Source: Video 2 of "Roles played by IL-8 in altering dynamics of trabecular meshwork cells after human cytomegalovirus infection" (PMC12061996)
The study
The authors infect primary human trabecular meshwork cells, from the eye's fluid outflow tissue, with HCMV strain TB40/E, or expose them to the chemokines IL-8 or CCL2, and examine cell behaviour, in some experiments with chemokine receptor blockers.

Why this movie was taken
It is the infected condition (multiplicity of infection 1); the label mentions no blocker. Cells were plated sparsely on fibronectin-coated 96-well plates. Red is SiR-actin, a live stain for actin filaments; virus is not labelled. One panel, widefield fluorescence time-lapse at 37°C and 5% CO2. Imaging ran up to 24 h after exposure; the frame interval and exact start and end are not given, and no clock or scale bar is visible. Analysed fields were 1410 × 1060 µm; this movie probably shows one, but that is not stated.

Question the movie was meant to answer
How do the position, shape and actin of infected cells behave over time?

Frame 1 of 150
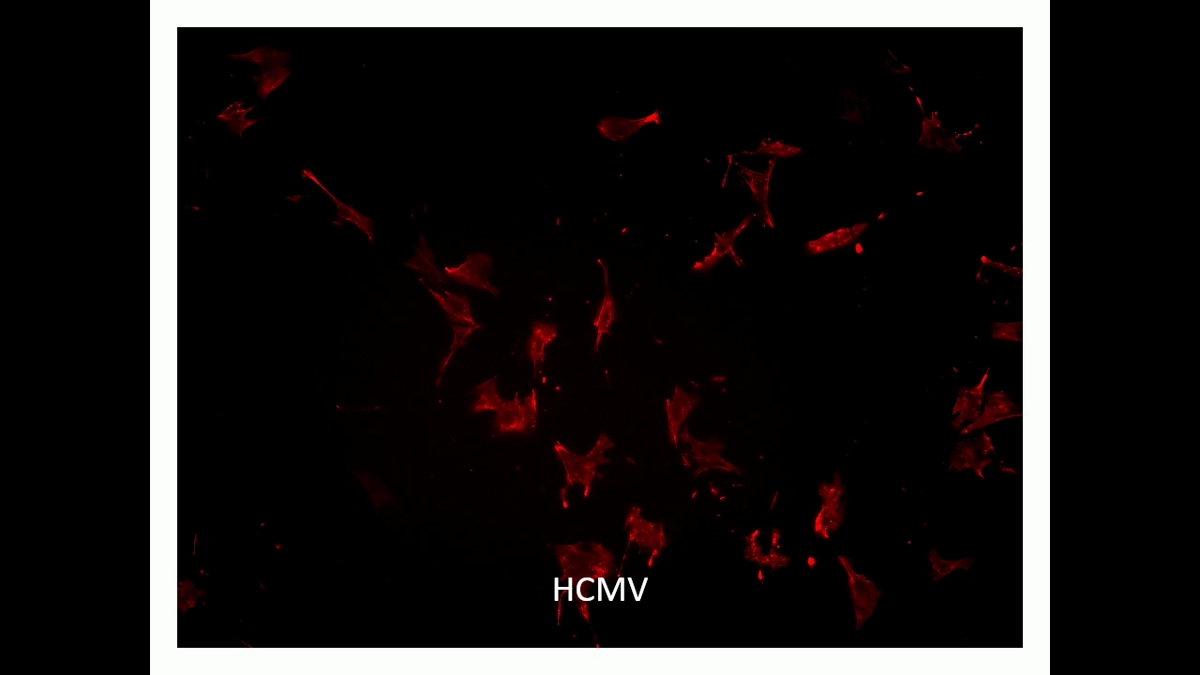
Trabecular meshwork cells line the collagen beams through which aqueous humour leaves the eye. Their actin cytoskeleton helps set outflow resistance: actomyosin contraction stiffens the tissue, and the same filaments let the cells spread, pull on matrix and crawl. On fibronectin, integrins link actin bundles to the substrate; actin polymerization pushes the front forward while myosin II retracts the rear. HCMV entry is known from other cells to trigger signalling that can remodel actin, and infected cells can release chemokines such as IL-8 and CCL2, which might drive migration in the sender or its neighbours. The movie asks how cells exposed to virus move and reshape; without a viral label, it cannot show which ones are infected.

At the start, the cells are attached, sparse and mostly free to move independently, though a few touch. SiR-actin shows varied shapes: spindles with one long process, broad triangular cells, and multipolar cells whose concave edges between anchored corners suggest contractile tension. Bright actin at tips and margins probably marks protrusions or adhesions, while narrow trailing-looking extensions could be retracting tails. Small actin-positive pieces between cells may be fragments shed during earlier retraction, or debris. Direction of movement, and any effect of virus, cannot be judged from one frame.

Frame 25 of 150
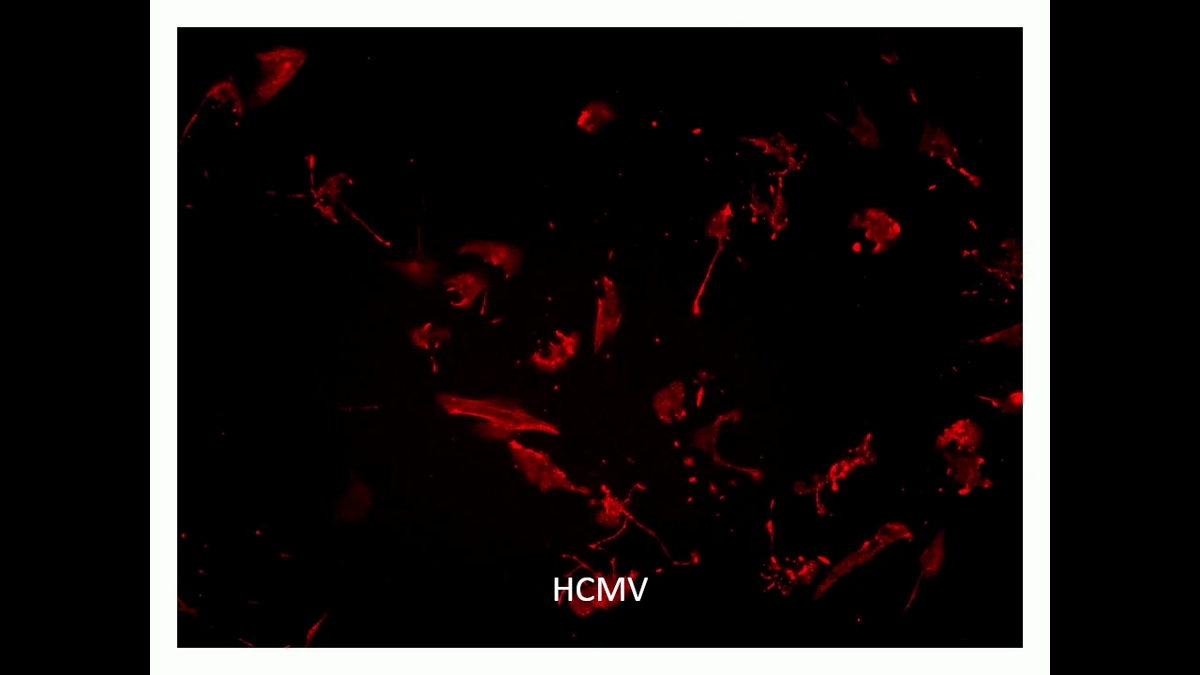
The cells are contracting and pulling their bodies away from adhesions that do not let go, so many have changed from broad, spread shapes to compact bodies with thin, beaded arms. One broad cell near the bottom has withdrawn into a star-shaped body while its arm tips stayed behind. A cell near the top stretched a tail, which broke into actin-positive dots as its body rounded up. In the central pair, a tail disappeared and left a row of fragments, which supports the earlier idea that at least some pieces are shed in retraction.

Probably myosin II is pulling faster than integrin adhesions release. Not every arm is a tail: one cell pushed a process outward, quickly at first, then slowly. Another elongated and assembled long parallel bundles, probably stress fibres, so actin assembly continues. Paths share no obvious direction. Virus could promote the rounding and branching, but stain or light stress could too.

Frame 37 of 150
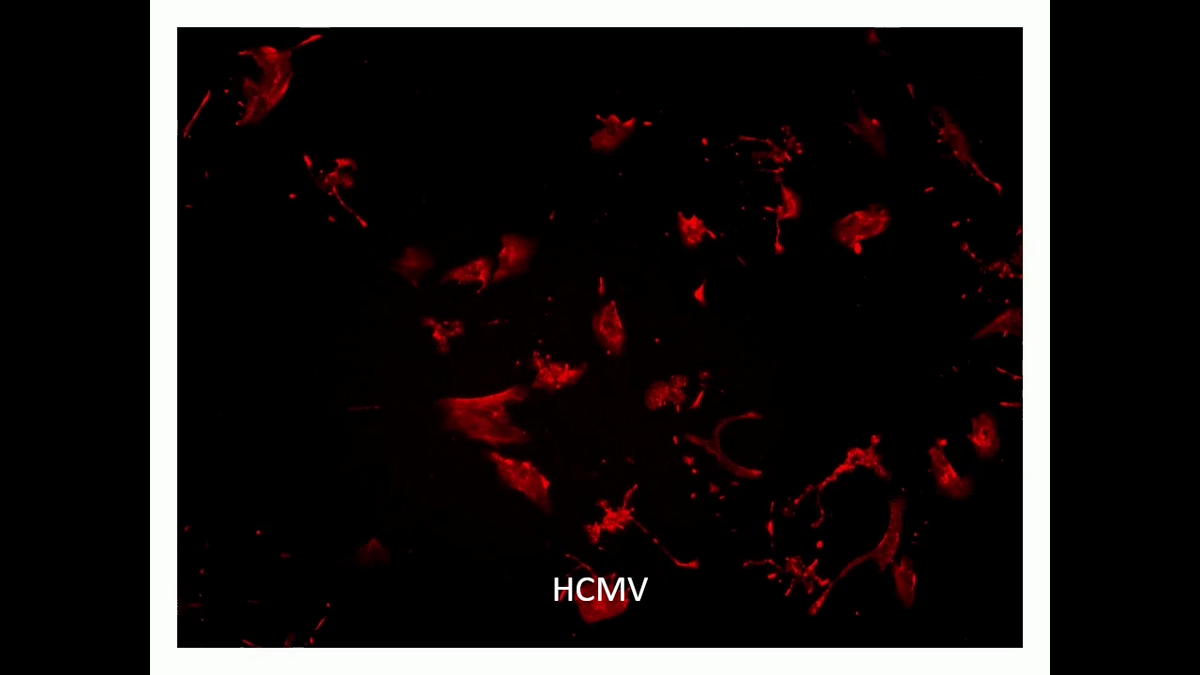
The cells are cycling between spreading and retraction, and several now break off a tail and leave it on the fibronectin. The cell that had a long, club-ended tail stretched it until it snapped; its body compacted, while the actin-rich tip stayed near its old site. A spindle cell nearby drew out a tail, then left its end behind, directly confirming that retraction sheds at least some of the fragments. Probably myosin-driven tension tore membrane before the adhesions released, although weak disassembly of adhesions would look similar.

Retraction is not a one-way collapse. The cell with long parallel bundles pulled back one frayed end and widened into a fan with a cable-like concave edge, so that alignment was temporary. A blebby, rounded cell on the right respread into a smoother oval, arguing against imminent death there. Another cell thinned into a three-armed arc, and two central neighbours separated as one withdrew its process. Movement remains uncoordinated, and infection's contribution cannot be isolated.

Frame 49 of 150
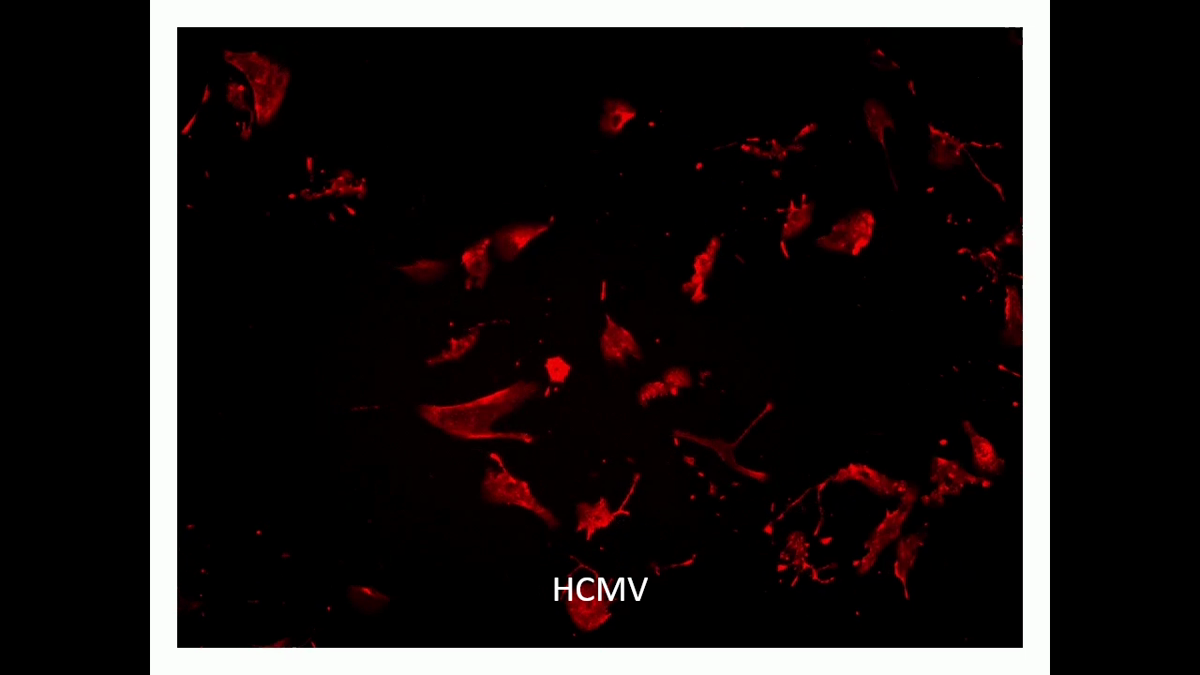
The cells keep converting spread shapes into compact ones, and one has now rounded up almost completely. Above the fan-shaped cell, a ruffled, many-fingered cell withdrew its projections into a small, dense body, where actin appears concentrated, partly because a rounded cell is thicker. This could be mitotic rounding, strong contraction or early death; division, respreading or fragmentation would tell them apart.

Elsewhere, tension is focused between fixed anchors. The fan cell drew in the margin between two arms and concentrated actin along its edges, while the arc-shaped cell straightened into a Y, as expected if its three ends hold while actomyosin pulls. The lower star-shaped cell snapped its long tail and left the tip behind.

Some shed pieces are apparently recovered. An oval central cell reached toward an actin-positive rod beside it and withdrew; the rod is gone from the fibronectin and a bright spot now sits on the cell's edge, so the cell probably picked it up, although loosening of the rod would also remove it. In other trabecular meshwork cultures, untreated cells do take up some actin-rich vesicles (PMC7693753). An upper cell also lengthened back over the site of its own shed tip, perhaps rejoining it.

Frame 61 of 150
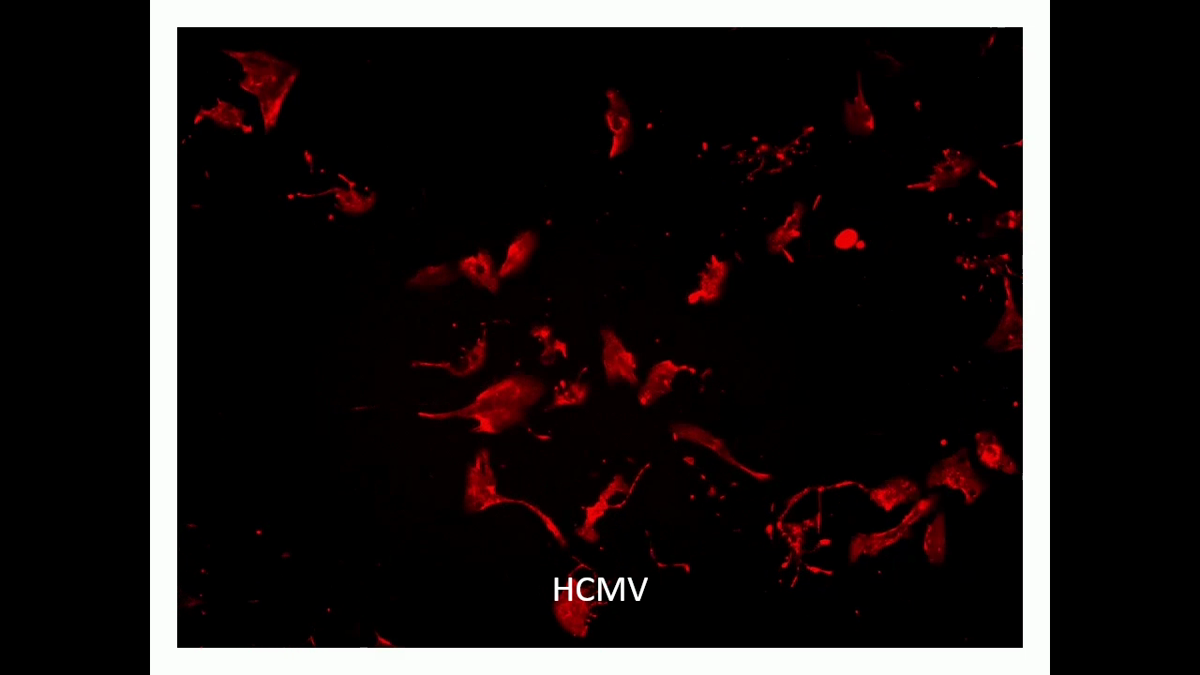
The rounded cell above the fan-shaped cell has divided, which settles the earlier question: its rounding was mitotic, not terminal contraction or death. Two small, similar cells now occupy its place; they first sat side by side, then moved apart and put out actin-rich projections as they respread. In other cells, HCMV usually arrests the cycle, so this one was probably uninfected or already past the block when exposed; without a viral label, neither can be shown. A second cell, at upper right, has rounded into a smooth, compact body, and mitosis or death both remain possible. The small bright knob touching it is not a bleb but an actin-positive piece that has lain in that place since the start, so it is no sign of death.

Migration continues by tail release. The fan-shaped cell gathered its body away from a remaining tail and left the tip of its lower arm behind, whereas the Y-shaped cell withdrew one arm cleanly and became a spindle, so adhesions can also let go. A beaded cell near the top has broken into scattered actin-positive dots, possibly dying.

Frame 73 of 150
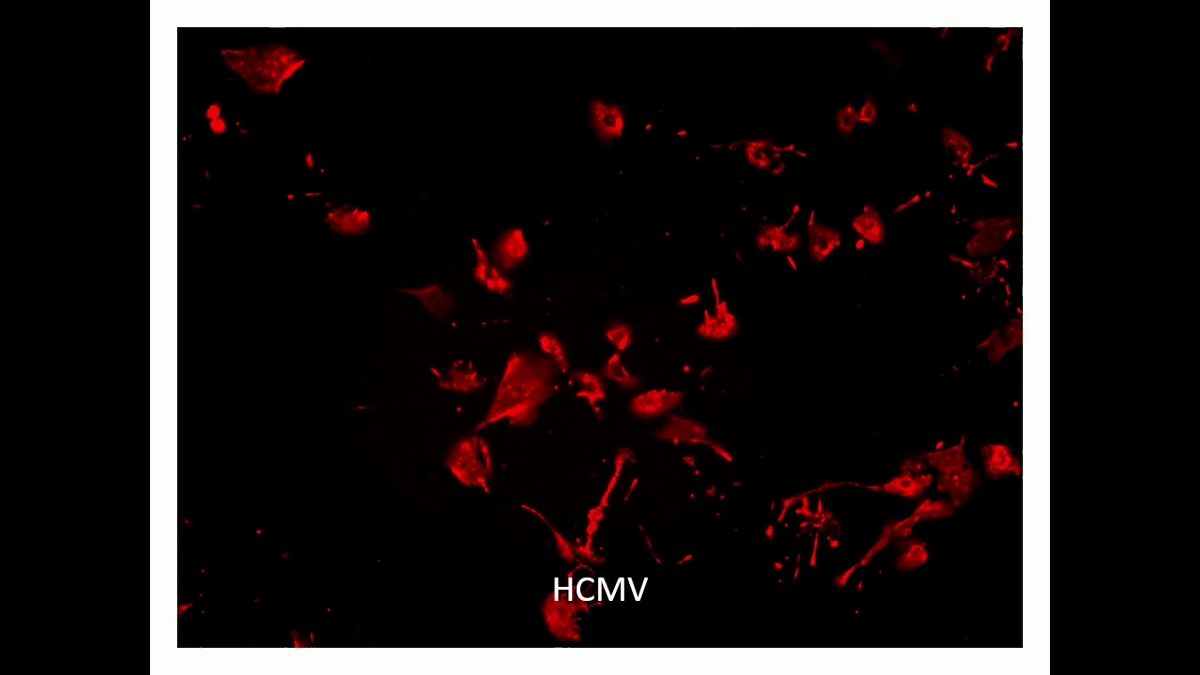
Cell division is now a major cause of rounding in this field. The compact cell at upper right has become two respreading daughters, resolving its ambiguity in favour of mitosis. A spindle-shaped central cell rounded up, then gave two small cells, and a ragged cell at upper left has become two bright, touching spheres, probably late in cytokinesis. A fourth pair near the top right may also be daughters, though no rounded stage was seen.

At multiplicity 1, roughly a third of cells would nominally escape infection. In other cells, HCMV exposure during S or G2 often lets mitosis finish before viral gene expression begins, so these divisions do not show that infection failed.

Between divisions, tail shedding continues: the cell below the fan-shaped cell severed its long tail and compacted, while the fan cell withdrew its tail and broadened. The supposedly dying beaded cell now appears as a compact body with arms, so that reading was probably wrong, unless a neighbour moved in.

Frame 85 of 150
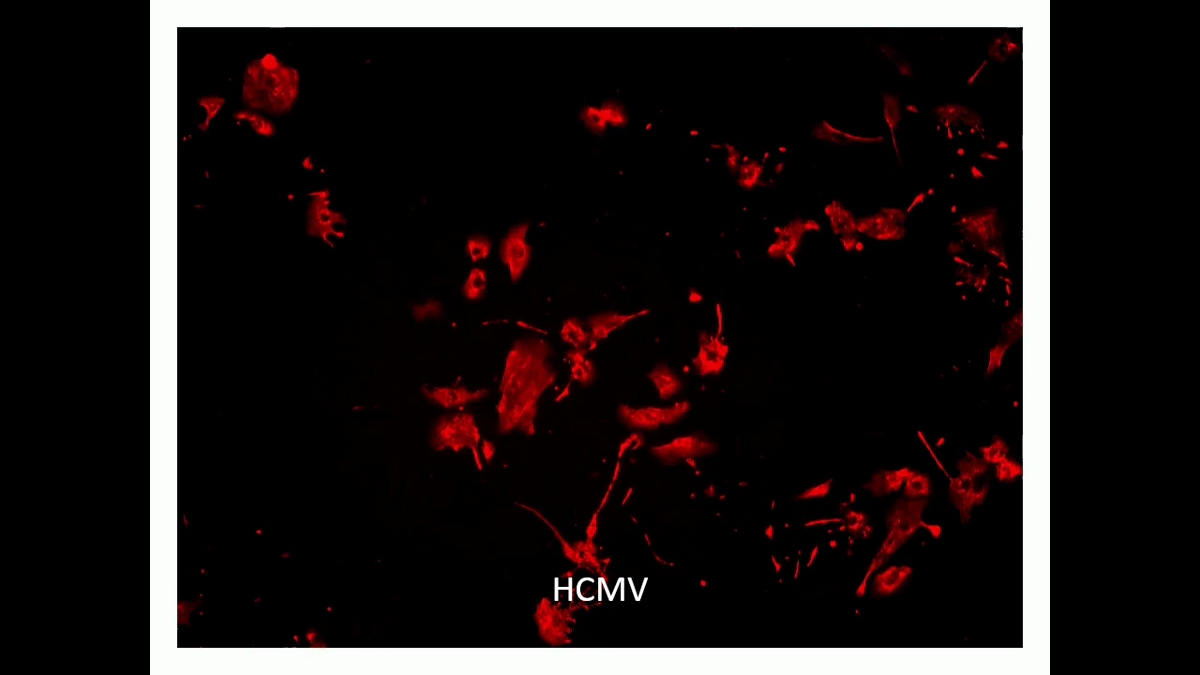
Division continues, and daughter cells quickly switch from rounding to crawling. The cell beside the oval cell left of centre rounded into two touching spheres, then became two respreading cells. At lower right, two more cells compacted brightly and each now appears as a pair, probably daughters. The touching spheres at upper left have separated and respread, confirming cytokinesis. The top-centre cell has become bright and two-lobed, so it may be dividing too.

Earlier daughters are polarizing away from each other. The central pair first stretched thin processes toward one another, either trailing tails or remnants of their bridge, then one moved off as a spindle while the other compacted. In other adherent cells, such opposing traction helps complete abscission.

Tail handling still varies: the fan cell withdrew its forked tail and elongated, while a neighbour left an actin-positive rod behind. Dispersal therefore partly reflects division, not necessarily virus- or chemokine-driven migration.

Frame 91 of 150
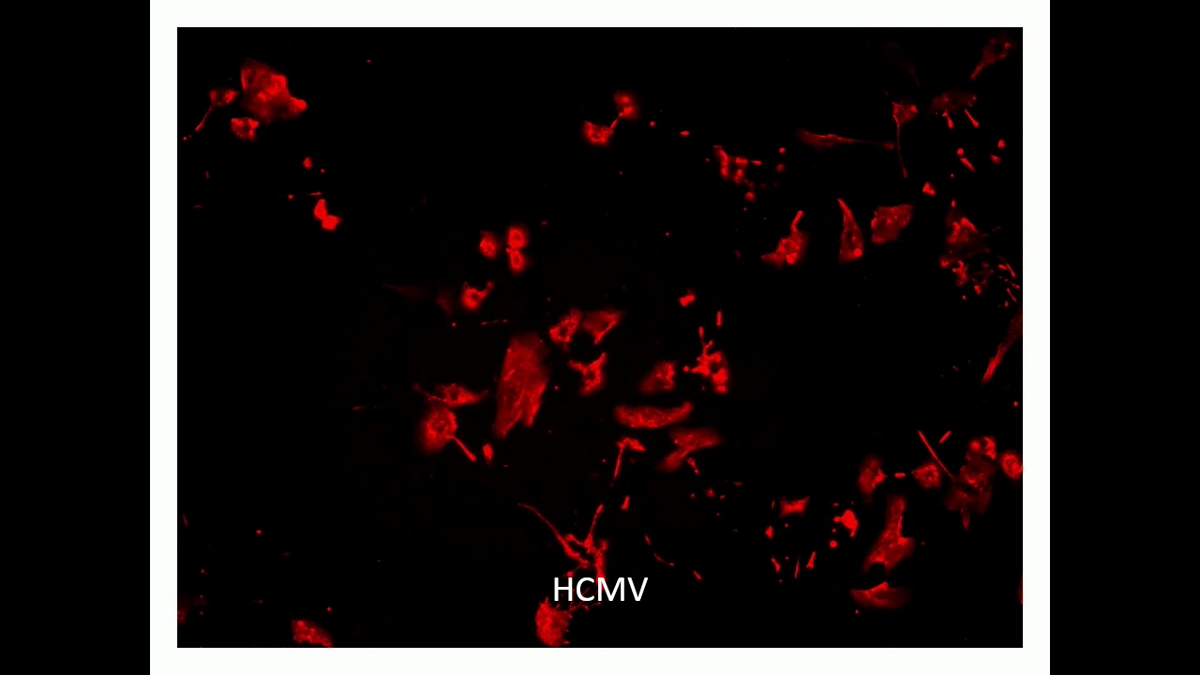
Cells are still entering and completing division. The oval cell left of centre went from spread to two touching spheres in a single image step, probably in cytokinesis. In other cultured cells, rounding and cleavage take tens of minutes, and the full sequence from mitotic onset to cytokinesis took about 2 h in a filmed trabecular meshwork cell (PMC7693753), so if images here are about an hour apart, the rounded stage can easily fall between them. The top-centre cell, previously ambiguous, is now two bodies joined by a thin actin-positive strand, supporting division; the strand may be an intercellular bridge or a stretched tail. The two suspected lower-right pairs have separated too. At upper left, the many-fingered cell has compacted into a bright two-lobed body, so mitosis, contraction or death remain possible.

Replating might have brought cells into mitosis within a similar window, independently of virus.

Retraction, probably driven by myosin, continues in the lower star-shaped cell, whose long upper arm broke and left its far part attached. Right of centre, a cell severed its tail and left a rod. The broad cell with parallel bundles barely changed, probably held by stable adhesions.

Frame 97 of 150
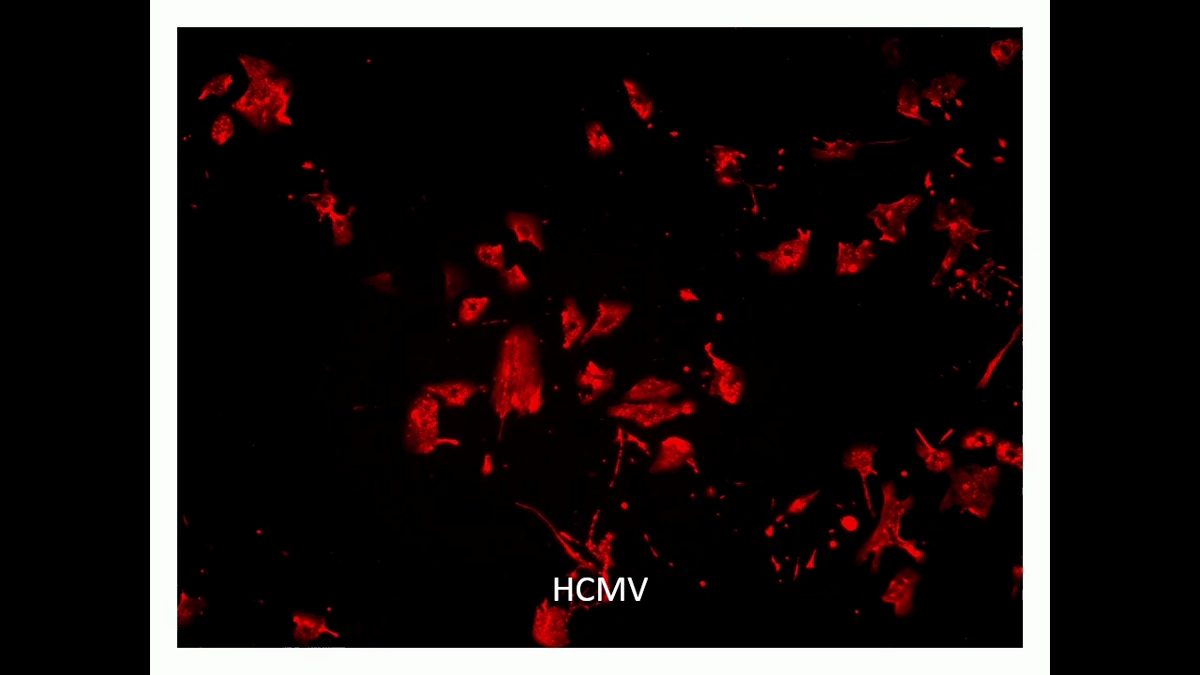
Newly divided cells are re-anchoring and starting to crawl, so respreading now outweighs rounding. The two touching spheres left of centre have separated into angular, flattened cells, confirming cytokinesis. The top-centre pair has lost its joining strand, so the bridge or tail has broken or been withdrawn. The compacted two-lobed body at upper left has put out branched processes, which makes death less likely; it now shows two dark, nucleus-like centres in two joined bodies, which favours division.

Retraction can also end in recovery. The many-armed cell right of centre resorbed most arms into one smoother body with a single blunt arm, leaving a small actin-positive piece behind. The parallel-bundled cell is not as firmly held as I suggested: its lower end pulled in and drew out a thin tail, so adhesions there are probably yielding.

The lower star-shaped cell's arms now look beaded, probably breaking down. At lower right, the remains of a many-fingered cell that had been leaving pieces around it have drawn into a small round body, about 26 µm across if the field is 1410 µm wide, with its fate open.

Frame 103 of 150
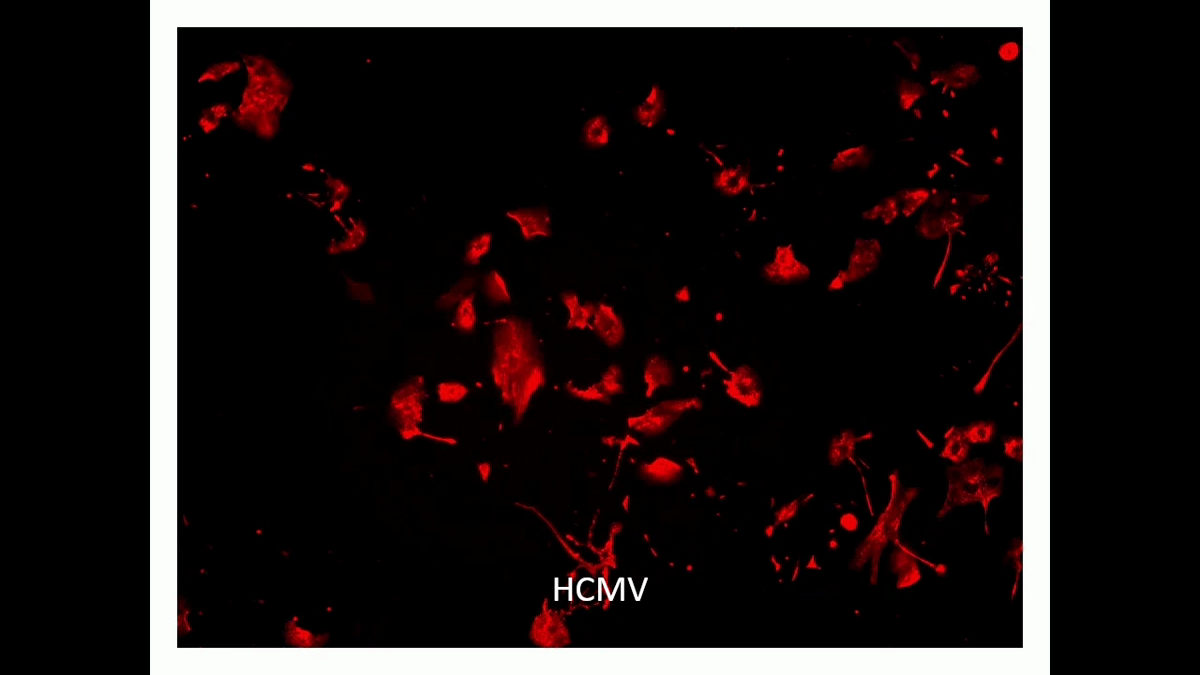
Cells are mostly crawling out of their own tails, and one uncertain division now looks settled. The two-lobed body at upper left has become two separate cells trailing fine actin-positive threads, so its compaction was probably mitosis. The cell in the top-right corner has become a bright sphere, perhaps entering mitosis, although death would look similar. The small round body at lower right is unchanged; given how quickly other cells divided, mitosis now seems less likely there.

Adhesion release still differs between cells. The parallel-bundled cell withdrew its thin lower tail cleanly and tapered, with its bundles less distinct, as expected if rear adhesions yielded and stress fibres partly disassembled. At lower left of it, one of two neighbours compacted and separated, while the other moved away from a fixed tail tip, stretching the tail. At right, a cell left a rod behind as it moved beside its neighbour. Directions remain mixed, so no shared attractant gradient is evident.

